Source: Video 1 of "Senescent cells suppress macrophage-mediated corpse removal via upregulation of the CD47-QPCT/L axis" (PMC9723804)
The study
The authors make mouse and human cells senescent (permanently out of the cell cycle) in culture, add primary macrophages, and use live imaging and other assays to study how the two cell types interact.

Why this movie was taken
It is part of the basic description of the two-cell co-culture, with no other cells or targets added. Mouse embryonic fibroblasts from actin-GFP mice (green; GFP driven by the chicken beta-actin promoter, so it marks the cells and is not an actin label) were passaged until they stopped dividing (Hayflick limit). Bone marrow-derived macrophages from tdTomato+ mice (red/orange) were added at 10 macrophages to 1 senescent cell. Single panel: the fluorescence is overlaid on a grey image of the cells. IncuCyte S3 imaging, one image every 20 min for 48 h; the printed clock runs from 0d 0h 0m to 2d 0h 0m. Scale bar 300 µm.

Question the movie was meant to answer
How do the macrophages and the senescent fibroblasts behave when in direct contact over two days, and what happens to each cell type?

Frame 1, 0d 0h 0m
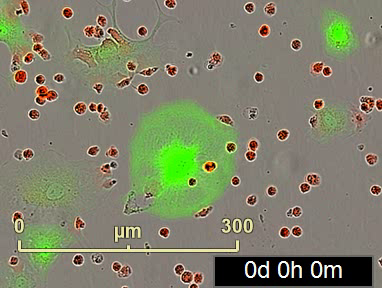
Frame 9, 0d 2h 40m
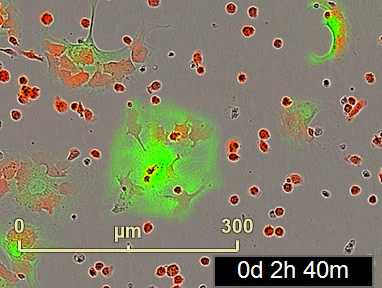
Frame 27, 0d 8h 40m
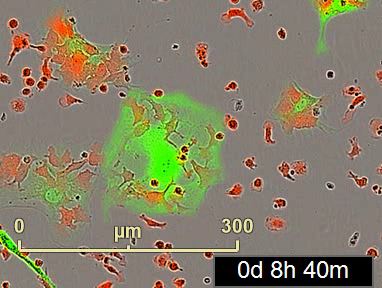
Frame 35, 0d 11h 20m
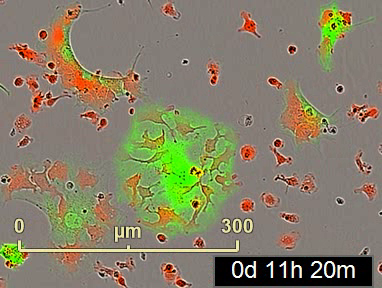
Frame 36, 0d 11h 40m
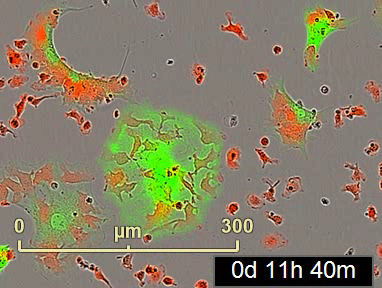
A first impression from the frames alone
Corpse-like, unlabelled bodies lie uncleared among motile macrophages. The notes say engulfing ability cannot be judged without another target, but the field may contain incidental ones. Seen: a granular, tdTomato-negative body beside the central fibroblast stays recognisable for about 21-23 h while macrophages crawl within a few tens of micrometres. A second dark body, apparently double, near the lower-right corner is still there at 2d 0h. Known: healthy macrophages usually clear apoptotic cells they contact within hours. Inference: if these are dead cells, non-clearance would fit reduced corpse removal near senescent cells. They could instead be mineral debris, old necrotic remains without eat-me signals, or objects that are never properly touched, and there is no macrophage-only control.

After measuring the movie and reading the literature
Two dead-looking bodies lingered, apparently untouched by macrophages
Two unlabelled, dead-looking bodies lay on the dish for about a day or two beside crawling macrophages without any visible touch, so they cannot show failed clearance; other bodies that were touched were held or carried for hours without being seen to vanish, for reasons this single movie cannot settle.

No death marker, inside/outside stain or macrophage-only control exists for this movie, so neither the nature of these bodies nor the cause of their persistence can be proved here.

The two named bodies are real. A, granular with a thin vesicle, lies beside the central fibroblast from 0 to about 22 h. B, double, near the lower right, appears at 40 min, not at the start, and stays to 48 h. Both lack tdTomato and move with the specimen through stage jumps.

Do they show refusal by macrophages? In 2 of 2 no contact is visible in the usable frames while they lie there. For B, nothing red came within 26 µm of its centre in 113 frames, but 33 frames are unusable and the clock box hides one side. For A the nearest red was usually about 30 µm until a macrophage-laden fibroblast arrived at frames 69-70; a macrophage tip may have touched it from frame 64. Being missed for 23 h is ordinary: 22-24% of initially clear substrate was unvisited too. Being missed for 48 h is less so, at 3-4%. Lack of encounter is therefore the best account of A and B, and failed clearance is not supported for them.

The rest of the field is mixed. C sat alone for about 36 h, then stuck to a macrophage within one or two frames and was carried for 12 h. P was drawn inward by a fibroblast extension once reached, and D was overrun. But G was pressed against macrophages for about 7 h, and H lay at a fibroblast edge with macrophages for about 5 h, both still looking outside. Of six contacted bodies, none was shown to be digested. So contact does not guarantee prompt clearance here. Whether this reflects slow engulfment, indigestible remnants or missing signals is untested; G and C were with macrophages on bare plastic, and the paper finds that suppression needs contact with senescent cells.

The source paper already measures reduced uptake of labelled apoptotic and secondary necrotic corpses, bacteria and beads with proper controls. For mouse macrophages with Hayflick cells the drop is about 10-30%. It cites Video 1 only for motility, and I found no mention of these bodies.

Conclusion: persistence confirmed with a correction; the suggested cause is not supported for the named bodies; slow handling of other bodies is seen but unexplained. The useful test is uptake per real contact with labelled corpses, with and without senescent cells.

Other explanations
1. Suppression by senescent cells explains A and B: about 5%. For: the paper measures reduced uptake in such co-cultures. Against: no seen contact in usable frames means no failed attempt; the suppression needs cell contact; the Hayflick BMDM drop is only about 10-30%.
2. Slow engulfment or digestion after contact, as a separate process in other bodies: about 40% (raised after). For: G about 7 h and H about 5 h still outside, C carried about 12 h, A perhaps 9 h, and a macrophage with several dark bodies in every sampled frame 44-137. Against: inside and outside cannot be told in projection, identities in clusters are by eye, and remnants may be indigestible. If real, cause unknown: G and C sit on macrophages on bare plastic, not over a fibroblast at the time, and no control exists.
3. Bodies lack find-me or eat-me signals (old remains, debris): about 15% as main cause for A/B; could also explain G and H. For: no directed approach seen. Against: C and P are readily attached or moved.
4. Dust or optical artefact: under 2%. Bodies move with the specimen, B settles after frame 2, A is displaced by cells.

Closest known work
Nearest opened: PMC9723804 (source): reduced corpse uptake by macrophages with senescent cells, with labelled corpses and controls. Same system and idea; it does not describe incidental bodies. What is left as new is only by-eye notes on a few unmarked bodies, with no new mechanism.
PMC7612538 (opened at keyword passages): Drosophila macrophages with uneven corpse burden in vivo, and models of randomly placed or chemotaxing phagocytes; supports encounter and burden as factors in clearance, different system.
Abstract only: PMC4047901 (late apoptotic cells differ in C1q binding and monocyte uptake; relevant to rival 3), PMC9632905 (senescent tumour cells engulf cells), PMC5712531 (non-professional phagocytes including fibroblasts).

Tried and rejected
Contacts of A and B ignored by macrophages: none seen in usable frames. Optical dirt: rejected by specimen co-motion. My first draft claimed that touched bodies are promptly handled; a further look found G and H in contact for hours while still outside, so that claim was narrowed. Discarded measurements: automatic track of C (4 of 66 frames well matched), of B in a check after about frame 60 (locked on the clock box), and of P after frame 120 (it was moved). The red-mask distance is not a sensitive contact test over bright green cells, so A was also read by eye. Failed digestion as a conclusion: not accepted, as internalisation cannot be judged.

